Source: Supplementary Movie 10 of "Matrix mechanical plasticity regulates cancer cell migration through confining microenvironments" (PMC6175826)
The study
The authors embed cancer cells in 3D hydrogels, interpenetrating networks (IPNs) of alginate and reconstituted basement membrane matrix. The gels are nanoporous, with similar starting stiffness and the same ligand density, but differ in mechanical plasticity, meaning how much deformation stays after a force is removed. They test whether plasticity affects cell shape, protrusions and migration.

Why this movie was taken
It shows actin dynamics in the low-plasticity (LP) IPN; a companion movie shows the high-plasticity gel. Cells are human breast adenocarcinoma MDA-MB-231 stably expressing RFP-LifeAct, which labels F-actin, fully encapsulated in the gel and given medium with serum and EGF (50 ng/mL). Left panel: raw RFP-LifeAct signal in grey. Right panel: the same signal in red merged with bright field. Both fluorescence views are maximum intensity projections of a confocal stack. Frames are 5 min apart; the printed clock (h:min) runs from 00:00 to 01:25. Scale bar 10 µm (white bar, lower right).

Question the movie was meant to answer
How are actin signal and cell outline arranged in cells inside this gel, and do they change over time?

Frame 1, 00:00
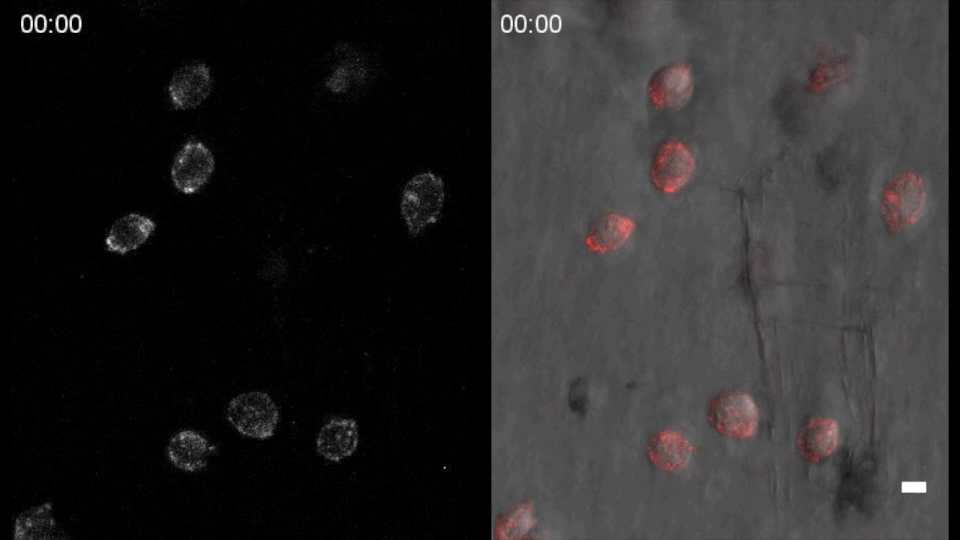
These MDA-MB-231 breast cancer cells sit singly inside an alginate-basement membrane network whose pores are far smaller than a cell, so to spread or move they must open space. Their main tool is F-actin, reported here by RFP-LifeAct: a thin actomyosin cortex under the membrane sets tension and rounds the cell, while local polymerization can push out protrusions, and adhesions to the matrix, probably through integrins binding laminin, let the cell pull. In a low-plasticity gel, a push or pull is mostly undone elastically when force stops, so the experiment asks whether cells with serum and EGF to stimulate motility can still build lasting protrusions.

At the start, the cells are compact and round to oval, roughly 15-20 µm wide and 19-27 µm long, with none extending a long protrusion. LifeAct marks a patchy rim and small puncta instead of long stress fibres; puncta within the outlines may lie on the upper or lower cortex, since the stack is projected. Some oval cells concentrate actin at their ends. The rightmost cell tapers to a short point and carries a broad actin patch inside its outline, and the lower-left round cell bears a side nub about 3 µm long, perhaps small protrusion attempts. The dark creases between cells carry almost no LifeAct signal, so they are probably features of the gel. One frame cannot show whether these actin patches are stable or turning over.

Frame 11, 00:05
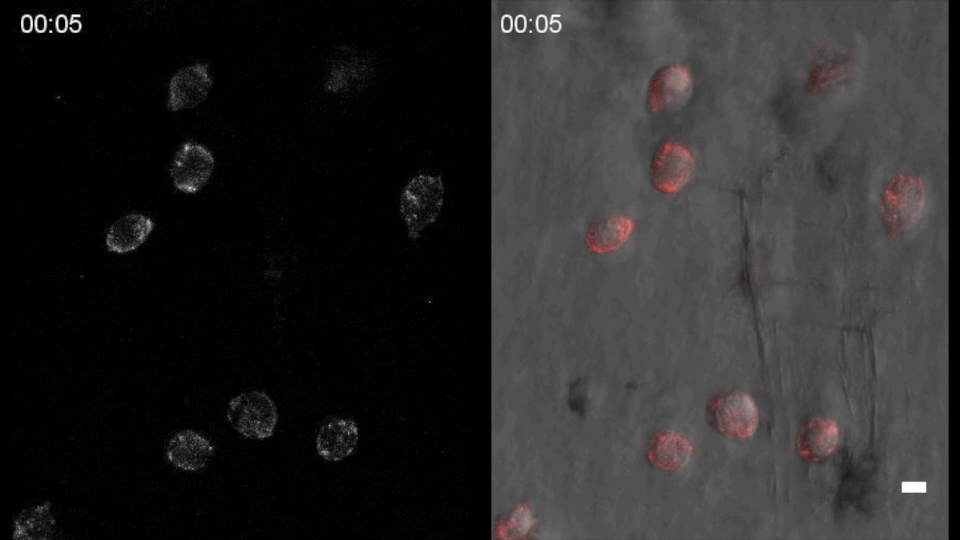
The cells appear to be remodelling their actin cortex while staying in place. Over five minutes none of them travels or extends a long protrusion, but LifeAct shifts along their edges. The slanted oval cell loses its strong concentration at one end and its rim becomes smoother and more even. The rightmost of the three lower cells gains a bright patch on its lower edge, and the lower-left round cell's side nub shortens from about 3 to 1 µm but keeps an actin punctum at its tip, so the protrusion has partly retracted rather than vanished. The uppermost oval cell loses the bright focus at its lower pole while that end becomes more pointed, and the tapered cell keeps its short tip.

In other cells, cortical actin typically turns over within a few tens of seconds (PMC6080608), so these patches have probably been rebuilt rather than slid along, though five-minute sampling cannot separate the two. The nub's shortening would fit a gel that springs back, but cells also retract small protrusions on their own, and slight rotation or refocusing could alter some puncta.

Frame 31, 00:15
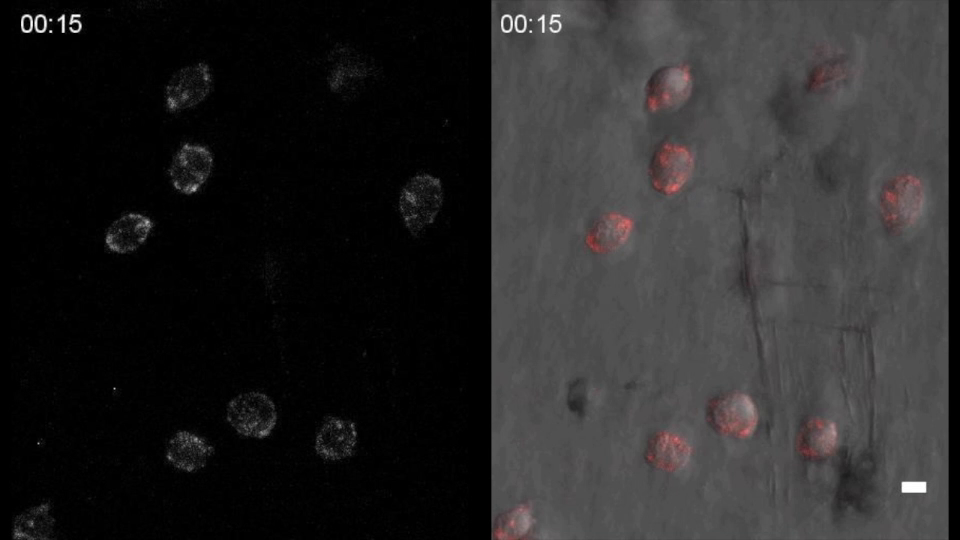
The cells keep rearranging cortical actin without turning it into movement: over ten minutes their centres stay put to within about half a micrometre and no outline clearly lengthens. Single foci are short-lived, but favoured sites persist. The bright cap at the lower end of the middle oval cell loosens at 00:10, yet that pole stays richer than the rest of the rim and brightens again by 00:15. The lower-edge patch on the rightmost of the three lower cells fades over the same ten minutes. The slanted oval cell regains F-actin at its ends, and the uppermost oval cell concentrates it at both poles, so the poles may be favoured sites of assembly or contraction. The lower-left round cell still carries a nub of 1-2 µm at the same place.

The tapered cell's tip shortens and dims by 00:10, then holds at 00:15, so this small protrusion is only partly withdrawn. Probably the cell polymerizes actin there but cannot open much more space in the elastic gel. This movie measures no forces, however, and a tip drifting out of the imaged stack could also fade. All cells dim by about a fifth over the first 15 minutes, probably from bleaching, so the redistribution is firmer evidence than brightness.

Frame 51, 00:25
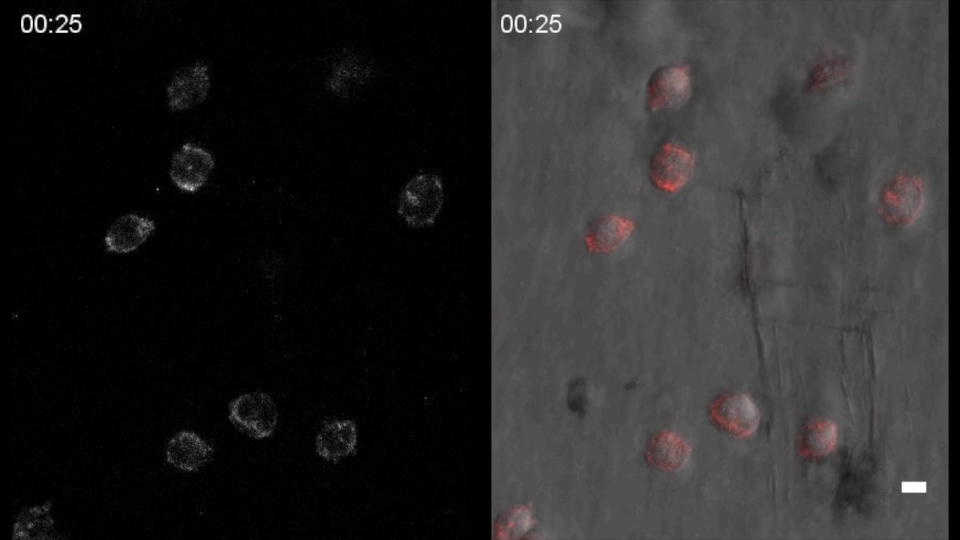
The cells still spend their actin activity on reshaping the cortex almost in place. The tapered cell keeps a short, forked tip at 00:20 and loses it by 00:25, leaving a rounded oval; the F-actin patch inside its projected outline is the one it has carried since 00:00, so this patch outlasts the tip. The middle oval cell brightens the cap at its lower end, a pole that has stayed actin-rich even while its foci changed. The uppermost cell instead loses its polar concentrations, so polar enrichment is intermittent rather than a fixed front or rear. The lower-left round cell keeps its nub.

The slanted cell sharpens one end into a small LifeAct-rich nub by 00:25, probably a new protrusion attempt. The middle of the three lower cells starts gathering actin along one side at 00:20 and has a strong band there by 00:25, lying partly inside its outline, while the opposite side grows poor in actin. Such asymmetry can precede movement in other cells, but here no cell has clearly travelled yet. Probably local assembly and myosin tension keep shifting without opening lasting space in the gel, though a small focus change could also sharpen some rims.

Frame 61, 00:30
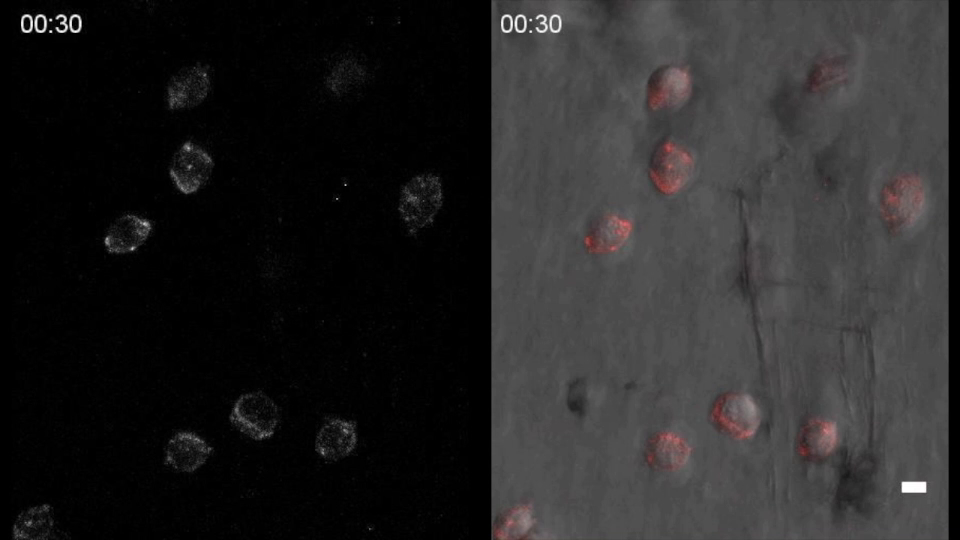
The cells start new small shape changes as others collapse, and one of them begins to shift slightly. The rightmost cell, which had rounded up after losing its tip, extends one of about 3 µm again at its lower end. Its retraction was therefore a pause, and the cell can probably try repeatedly to protrude at one site, though a slight rotation or focus change could also alter this outline. The F-actin patch inside its outline stays where it was.

The middle oval cell becomes more angular: the LifeAct focus at its upper pole brightens, while its lower cap spreads up one flank. The slanted cell's nub smooths back toward a bright spot on the rim within five minutes, so this attempt did not last. The middle of the three lower cells keeps its actin along the same side, and that edge has now drawn in by 1-2 µm, carrying the cell about 1 µm away from its actin-rich side. In other cells, higher cortical tension at the back powers retraction (PMC6080608), so this band probably acts more like a contractile rear than a protruding front, though myosin is unlabelled and rolling could contribute.

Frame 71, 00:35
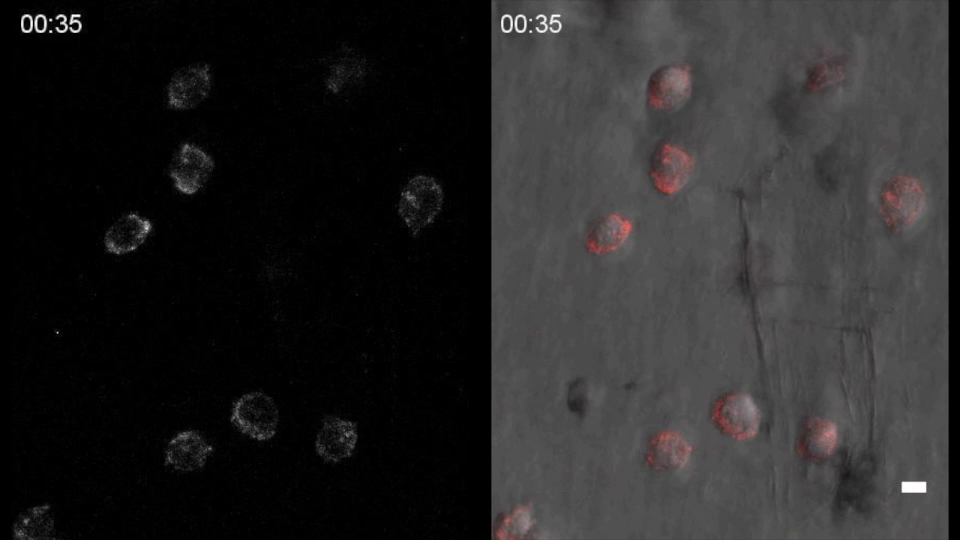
The cells continue to redistribute cortical F-actin nearly in place, and the protrusions that hold are small. The rightmost cell keeps its taper and draws it to a finer point at the lower end, while the patch in its opposite half persists as it has since the start. Actomyosin tension behind a weak protrusion would fit this arrangement, but the patch was there with and without a tip, myosin is unlabelled, and the patch may lie on the upper or lower surface. The lower-left round cell also still bears its short nub.

The slanted cell broadens the spot left by its nub into a bright polar cap without pushing the outline outward, so actin enrichment there does not by itself produce extension. The middle oval cell's upper and central foci dim but its lower cap remains. Among the lower cells, the middle one keeps its band on the same side, now for about 15 minutes, and holds the roughly 1 µm shift away from it. Actin-rich cortex there accompanies retraction, not advance, while the opposite edge gains little ground.

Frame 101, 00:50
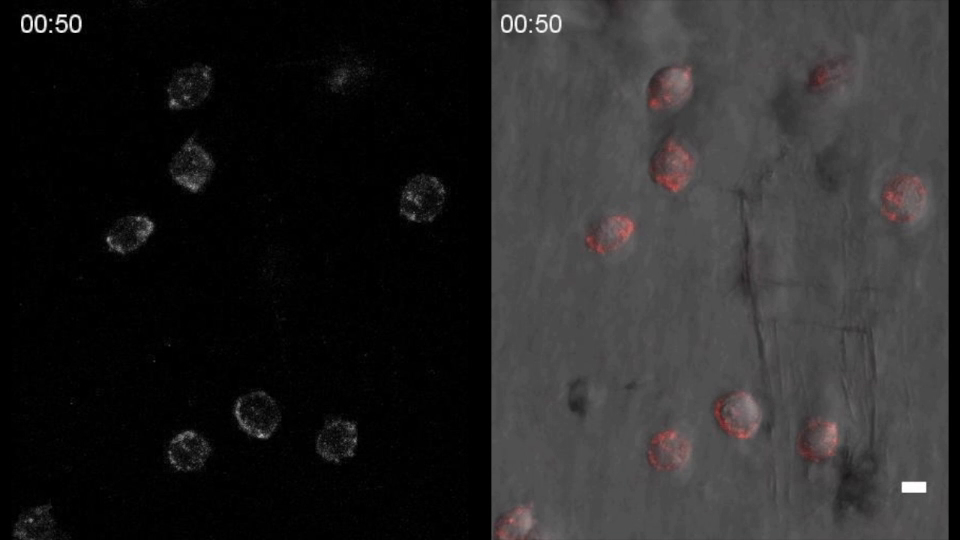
The cells keep making and withdrawing small protrusions, and none advances by one. The rightmost cell loses its sharpened point by 00:40 and stays rounded through 00:50, its lower edge drawn in by about 3-4 µm and now marked by bright F-actin, while its older internal patch persists. Its second attempt therefore also failed, collapsing within one five-minute step, as expected if cortical tension, perhaps helped by elastic gel recoil, outpaces assembly at the tip. The lower-left round cell's nub brightens at 00:40, then nearly flattens.

The middle oval cell draws its upper pole into a short, thin point, faint at 00:45 and 2-3 µm long at 00:50, while keeping its lower F-actin cap, so its new tip forms opposite the richest actin. The slanted cell briefly concentrates LifeAct at its lower pole at 00:45, then loses that focus by 00:50 while actin remains at the upper end; its poles seem to compete without a stable front. The uppermost cell regains polar foci.

The middle of the three lower cells has favoured the same side for about 30 minutes, and that edge has now retracted by 2-3 µm in all. This long-lived asymmetry moves the cell only slightly, away from the band, perhaps because the far side cannot push open new space.

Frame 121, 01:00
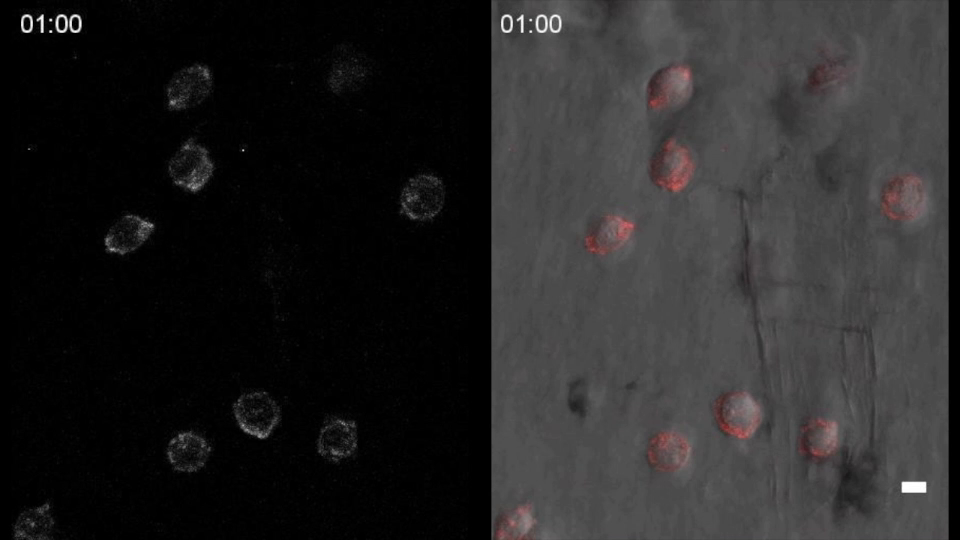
The cells go on exchanging one small protrusion for another, with almost no travel. The middle oval cell stretches its upper point to 3-4 µm at 00:55, then shortens it to about 1 µm by 01:00, leaving a rounder outline with a remnant at the same site. Its F-actin now runs along one flank and the lower side. This tip gains no ground, so probably the cell can hold a small point but cannot enlarge the space it pushes into, or cortical contraction pulls the tip back.

The slanted cell regains actin at its lower pole by 00:55, then sharpens at its upper end by 01:00 while both poles hold actin. Activity at opposed poles would give no net direction, which fits its lack of a stable front.

The middle of the three lower cells keeps its lateral band until 00:55, by which time it sits 1.5-2 µm from where it began. By 01:00 actin favours its lower edge and the outline there becomes slightly pointed. This asymmetry can therefore be repositioned around the rim, although slight rotation could contribute. The rightmost cell stays round with its internal patch still present.

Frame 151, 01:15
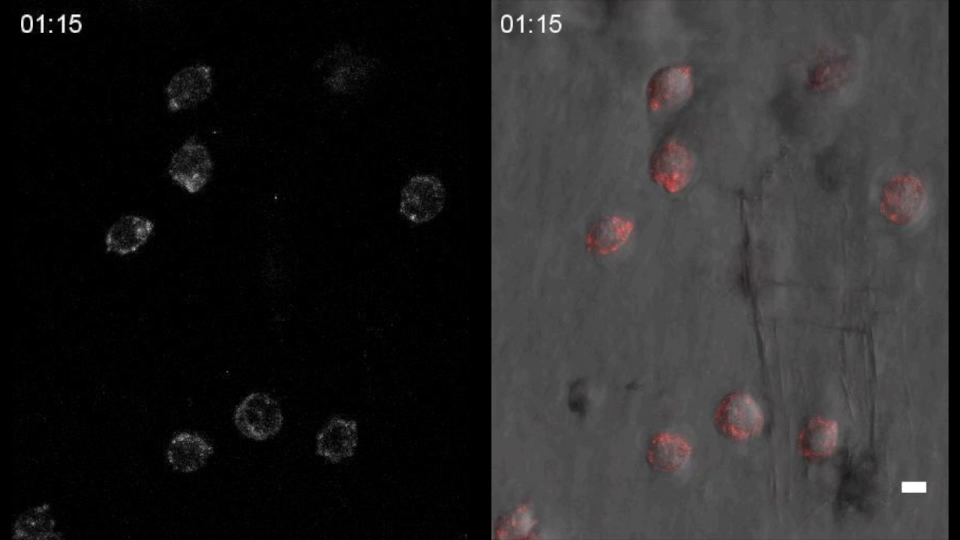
The cells keep dismantling and rebuilding cortical F-actin where they sit, and two long-lasting asymmetries weaken. The middle of the three lower cells holds actin at its lower edge at 01:05, shows an arc along one side at 01:10, and by 01:15 has a rounder outline with a more even rim, though its original side remains somewhat richer. Its bias did not mature into a front; cortical tension probably spread more evenly as local filaments turned over. The rightmost cell's internal patch, present since 00:00, also fades after 01:05.

The middle oval cell does the opposite. It condenses LifeAct into bright foci at its lower pole by 01:05, narrows that pole slightly by 01:10, and keeps the cap at 01:15, while its upper point regrows to about 2 µm by 01:05 and persists. The lower pole has stayed actin-rich throughout, perhaps as an adhesion or contractile site, and neither end gains ground. The slanted cell points its upper end at 01:05, then gathers a bright patch just inside it without extending further. The lower-left round cell shows its nub again at the old site. Active actin remodelling thus continues without productive migration, consistent with confinement by the gel, though this movie alone cannot isolate the role of plasticity.

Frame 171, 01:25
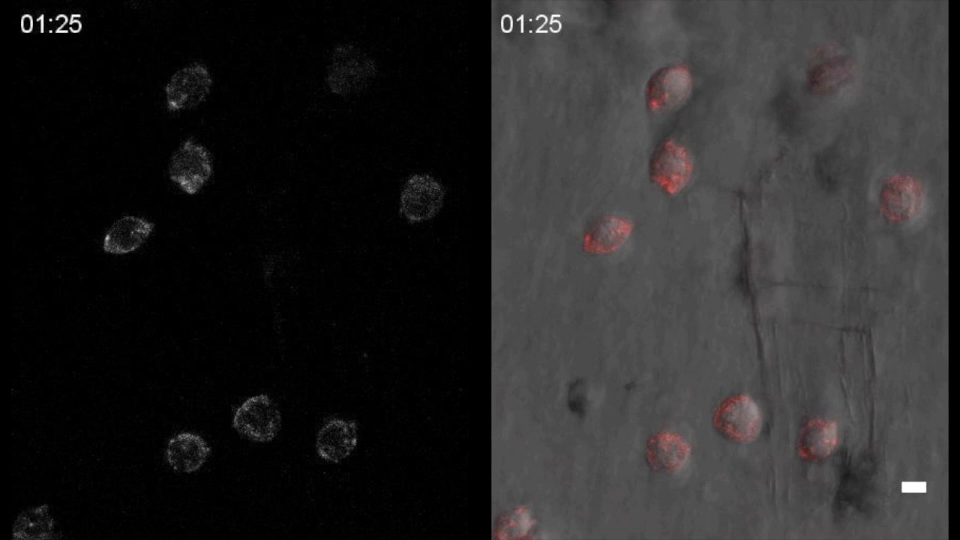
The cells end the movie compact, close to where they began, and still remodelling cortical F-actin. The slanted cell disperses the patch inside its upper end and pushes out a small nub there by 01:20. By 01:25 this has broadened into a taper and the cell is pointed at both ends, with LifeAct strongest along its lower flank, so it still has no single front. The middle oval cell keeps its lower cap and its short upper point for a further ten minutes without lengthening either end, as expected of a lasting contractile or adhesive site opposite a stalled tip, though neither is labelled.

The uppermost cell's upper focus dims but the lower one stays, and the rightmost cell loses its edge punctum and the last of its internal patch and stays round. The middle lower cell strengthens actin along its original side again at 01:20-01:25, so that bias returns rather than ending.

Over 85 minutes, the middle lower cell shifted by about 2 µm, away from its actin-rich side, while most other cells moved less than 1 µm. Actin is dynamic, but protrusions stay within a few micrometres and none leads to migration. Elastic confinement probably limits them; showing that plasticity matters requires the high-plasticity comparison.

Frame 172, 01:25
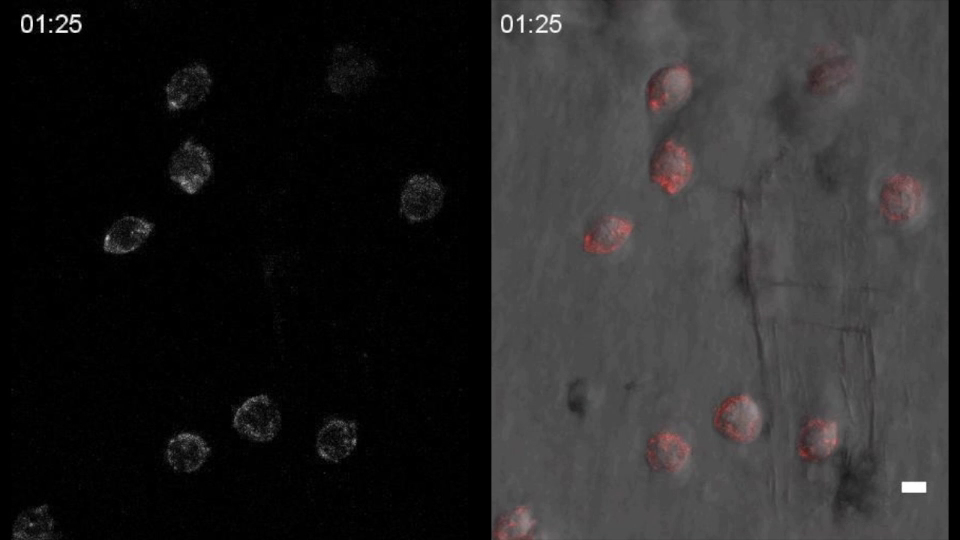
The cells show no new behaviour here, because the clock still reads 01:25 and every outline and LifeAct patch matches the previous frame. No biological time has passed, so this stillness doesn't mean that cortical F-actin has stopped turning over.

The repeated view does confirm the cells' final state. The slanted cell is tapered at both ends, the middle oval and uppermost cells keep F-actin concentrated at their lower poles, the middle oval cell still holds a short upper point, and the lower and rightmost cells remain compact with patchy cortical actin. None has a long protrusion. Over the movie, actin and outline were only loosely coupled: F-actin patches formed and dispersed, often without any extension, and small tips either withdrew, recurred at the same site, or persisted without growing. Where one cell did shift slightly, it moved away from its actin-rich side. Probably cortical tension and elastic resistance from the gel keep the cells compact, but neither was measured here.

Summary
MDA-MB-231 cells in the low-plasticity gel sit in pores far smaller than themselves, so moving requires opening space. Cortical F-actin, reported by LifeAct, shapes the cell and can push out protrusions, but this gel largely springs back when force stops. Over 85 minutes the cells kept rearranging actin and none migrated; most centres moved less than 1 µm. At 00:00 they were compact, with patchy rims and no long protrusions. The rightmost cell lost its short tip by 00:25, regrew it from 00:30 to 00:35, and was round by 00:40, while an actin patch inside its outline lasted from 00:00 to about 01:05 before fading. The slanted cell made a nub at 00:25 that smoothed by 00:30, and ended tapered at both poles. The middle oval cell formed an upper point at 00:45, 3-4 µm long at 00:55, and kept a shorter one to the end. The lower-left cell kept or regrew a 1-3 µm nub at one site. The middle lower cell gathered actin along one side from 00:20; that edge retracted and the cell shifted about 2 µm away from it. The bias weakened by 01:15 and then returned. Probably cortical tension and elastic gel resistance limit protrusion, but neither was measured.

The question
F-actin lies mainly in a patchy cortical rim with puncta and polar caps, inside round to oval outlines about 15-20 µm wide and 19-27 µm long; no long stress fibres are resolved. Both change, but modestly. Many actin foci form and disperse within 5-10 minutes, while some enriched regions last 30 minutes or more. Outlines gain and lose points of up to about 4 µm. Frames 00:00, 00:25 and 00:35 show a tip present, lost and regrown; 00:15 and 00:55 show the middle lower cell's edge drawing in beside its actin band. The movie answers the descriptive question clearly for these few cells. Five-minute sampling and projection leave turnover rates and the depth of actin patches unresolved. It cannot alone show that low plasticity is the cause; the companion high-plasticity movie shows several cells with protrusions of more than 10 µm, up to about 28 µm, which supports that reading but is one field per gel.

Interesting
First, the middle lower cell moved away from its actin-rich side. This could mean the band is a contractile rear, as in other cells where tension at the back powers retraction (PMC6080608), or that the cell rolled. Confidence is fairly high in the small shift, seen in both bright field and LifeAct, and low in the cause. Imaging myosin II with beads in the gel, then inhibiting myosin, would test it.

Second, short protrusions recurred or persisted at fixed sites: the rightmost cell's lower tip, the middle oval cell's upper point and the lower-left cell's nub. This could mean a retained polarity cue, an adhesion, or a local weak spot in the gel. Confidence is fairly high in the recurrence, low in the cause; rotation could contribute. Faster 3D imaging with beads would show whether matrix deformation precedes each tip.

Third, the middle oval cell stayed richest in F-actin at its lower pole while its point formed at the opposite one, and the slanted and uppermost cells often enriched both poles. The lower pole could be a contractile rear or adhesion site, and competing poles could prevent a single front. Confidence is moderate in the pattern, low in function, since cell shape alone could concentrate projected signal. A membrane-marker control, paxillin imaging and local Rac photoactivation at one pole would test it.

